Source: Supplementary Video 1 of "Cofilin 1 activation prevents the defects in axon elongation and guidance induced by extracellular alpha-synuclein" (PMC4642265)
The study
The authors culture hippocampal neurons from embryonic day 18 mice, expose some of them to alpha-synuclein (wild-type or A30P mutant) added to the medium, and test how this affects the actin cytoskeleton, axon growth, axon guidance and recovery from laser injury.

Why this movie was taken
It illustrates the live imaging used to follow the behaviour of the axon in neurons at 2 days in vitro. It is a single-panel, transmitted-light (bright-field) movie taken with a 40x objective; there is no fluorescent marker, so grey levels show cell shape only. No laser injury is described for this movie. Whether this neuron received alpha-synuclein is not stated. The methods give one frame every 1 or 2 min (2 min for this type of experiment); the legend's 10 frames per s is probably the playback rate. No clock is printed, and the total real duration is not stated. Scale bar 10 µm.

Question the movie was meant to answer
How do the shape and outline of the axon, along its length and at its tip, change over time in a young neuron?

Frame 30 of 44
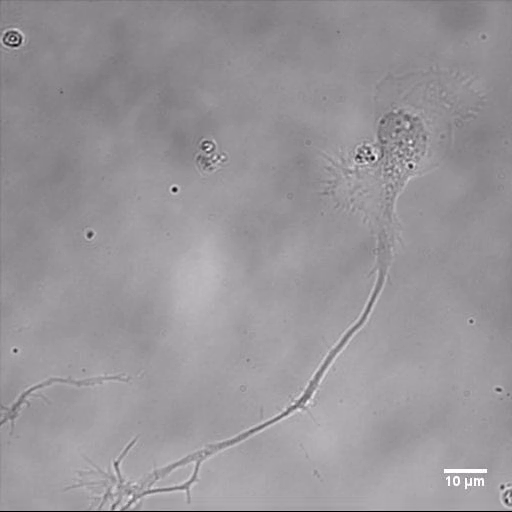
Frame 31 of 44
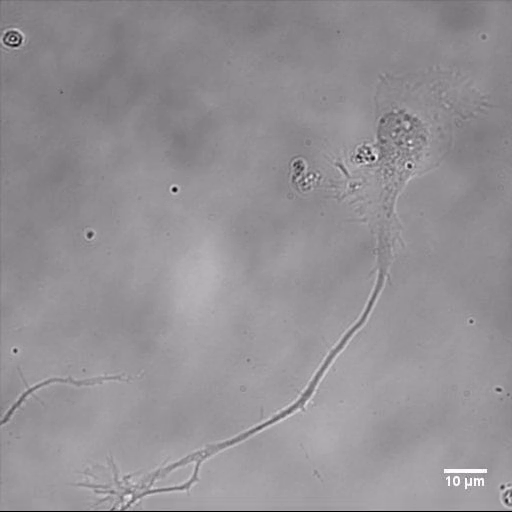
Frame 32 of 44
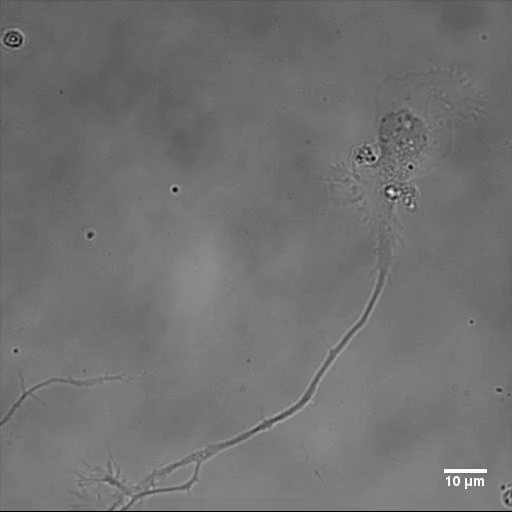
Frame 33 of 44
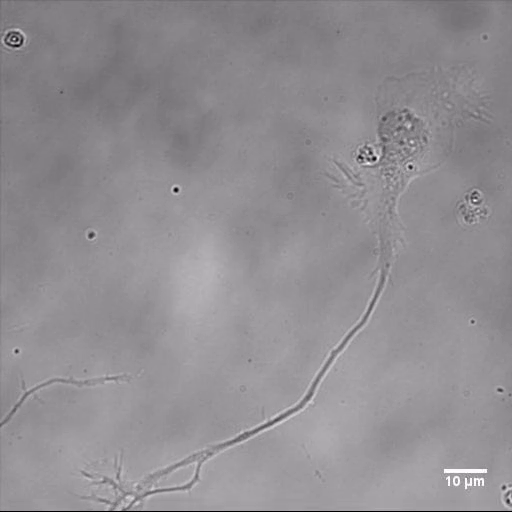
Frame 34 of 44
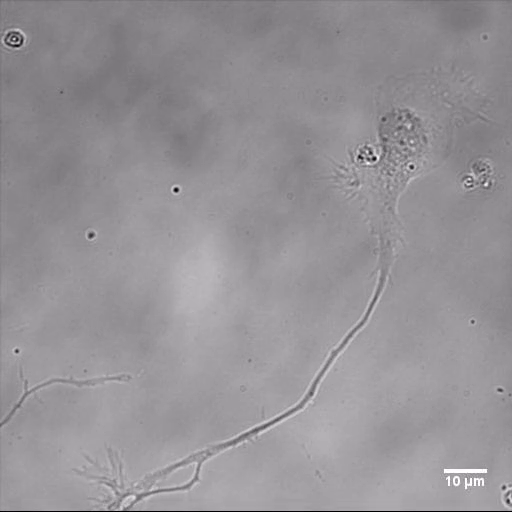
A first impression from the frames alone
An outward actin-wave-like disturbance changes form on the way: frilled, then nearly smooth, then frilled again, while its widening keeps travelling. Seen: a frilled swelling at the bend (frame 30) loses its filopodia by frames 31-33, yet a local thickening keeps advancing about 2-5 µm per frame. Short spikes return in frames 34-35 and long ones in frames 36-38. Shaft calibre rises from about 0.8 to at least 1.1 µm as it passes and slims over later frames. Established: growth-cone-like actin waves travel out along hippocampal neurites at about 2-3 µm/min and widen them (PMC5741660, PMC4805541). Inference: the travelling widening and the filopodial protrusion can be uncoupled, so a wave may persist as a low swelling that counts based on filopodia would miss. Without a marker, actin itself is inferred.

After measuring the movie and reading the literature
A travelling axon wave goes briefly almost smooth
In one nerve cell, one bulge covered in finger-like projections that was travelling down the axon lost nearly all of them for about five movie frames while a lower thickening kept moving along the same path, and projections then grew again near a branch point; the cause is untested.

The deciding tests, an actin marker, a volume marker and more waves, cannot be run on this movie. What follows rests on one wave in one neuron (1 of 1), with no clear repeat in the two other movies.

Young hippocampal axons send growth-cone-like waves from the cell body to the tip. The source paper uses this neuron to illustrate one, and reports mean velocities. The question is whether this wave lost its filopodia on the way while its swelling travelled on.

That much is seen. In the registered, straightened axon the widening advances every frame from the mid-shaft to near the branch. Side protrusions stay mostly at 24-31 µm² in frames 21-29, fall to 3-6 µm² in frames 32-35 and recover to 20-22 µm² by frames 38-39; the drop and recovery hold at all 12 filter settings tried. Enlarged views show a nearly smooth outline in frames 31-33, stubs in 34-35 and long spikes in 36-38. The smooth bulge stands 0.31-0.66 µm above baseline, against at most 0.105 µm in undisturbed shaft.

Several measurements narrow the claim. The widening shrinks by about 60% as the fringe goes, so this is weakening as much as uncoupling. The front doubles its speed from about 2 to 4 µm per frame, but begins to do so while the fringe is full, and speed does not correlate with protrusion. The smooth stretch is no thinner than shaft where the wave was frilled, so I dropped that cause. The smooth phase also overlaps the passage of a debris clump, and growth-cone protrusion is modestly lower then, so a flow effect is not excluded.

The best reading, at about 60%, is one wave that weakens, continues nearly without filopodia, and rebuilds them near the branch. The main rival is that the actin wave ended, a bolus of cytoplasm or microtubules ran on, and a new protrusive site formed at the branch. Bright field cannot separate them, and cause and mechanism are untested.

All five figures and the supplement were checked. Fig. 3a shows this wave frilled at 45 min and again at 70 min, with no panel between; Fig. 5 adds mean velocities only. The nearest paper opened, PMC5741660, shows waves that still travel after myosin inhibition removes their growth-cone shape. What remains new is a temporary loss and return within one wave, with no inhibitor described. Older key papers were not readable.

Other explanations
1. The actin wave ended at the bend, a bolus of cytoplasm or microtubules ran on, and a new protrusive zone formed at the branch. About 22%. For: the speed changes only for the middle stretch, widening is known to outlast waves (PMC4805541), and the branch is a likely site of protrusion. Against: the front slows to its former speed, and stubs ride on it before the branch. Not separable in bright field.

2. Passing medium flow or disturbance suppressed filopodia in an otherwise normal wave. About 12% (raised). For: a debris clump drifts past in frames 28-35 and the smooth phase is frames 30-35; growth-cone ridge area is modestly lower then. Against: filopodia are full in frames 28-29 with the clump already in view, the speed rise starts before the loss, and growth-cone spikes remain visible. The soma fringe is not a clean control, because the clump passes near it.

3. Focus or exposure artefact. Under 4%. Frames 29 and 32 are dark, but 30, 31, 33-35 are normal (144.8-153.7); nucleus sharpness is steady except frame 31, debris sharpness except frames 35-37 by position in the printed list; shaft ahead of the wave shows no false widening.

4. Separate stationary swellings. Under 2%: continuous slope.

5. Vesicle transport. Under 2%: dark particles give thin separate tracks.

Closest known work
Nearest: PMC5741660 (opened). LifeAct waves with filopodia and lamellipodia at 2.2 µm/min; blebbistatin abolishes their growth-cone-like shape, and the longer, thinner waves of nearly unchanged area still travel, more slowly. Same: a wave can travel without its fringe. Left as new here: the loss is temporary, within one wave, with no inhibitor described for this movie (alpha-synuclein status is not stated), and the front is faster, not slower.

PMC4805541 (opened): waves widen the shaft in and behind them, the widening persists and decays; light-induced waves can be only partially processive. No smooth episode in the passages read.

PMC5372798 (opened): phase-contrast waves; only propagative growth-cone-like structures counted; a neurite-width step concentrates or dilutes wave material in their model.

PMC12457675 (opened): wave speed on flat and ridged substrates; no such episode in the passages read.

PMC13538037 (opened): soma-initiated waves; waves dissipate in an Arp2/3-inhibited region.

Not readable: Ruthel & Banker 1998, Flynn 2009, Katsuno 2015, so an older description of variable wave form cannot be excluded.

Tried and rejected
Thin-shaft explanation: tested and rejected (smooth stretch 0.89-0.97 µm against 0.88-0.94 µm where frilled). Speed-protrusion trade-off: no correlation (rho -0.15, p 0.59, 15 frames of one wave). Unregistered side texture: spoiled by drift after frame 32, replaced by registration and ridge filter. Peak position of widening is noisy, so the front was used. Dropped frames: unlikely from drifting debris; the debris tracker locks onto other objects after frame 33. Second neurite as a control: failed both as a protrusion control (near zero throughout) and as a width control (measurement not valid). Thin static spike near 50 µm is not part of the wave. Video 3 kymographs too weak.

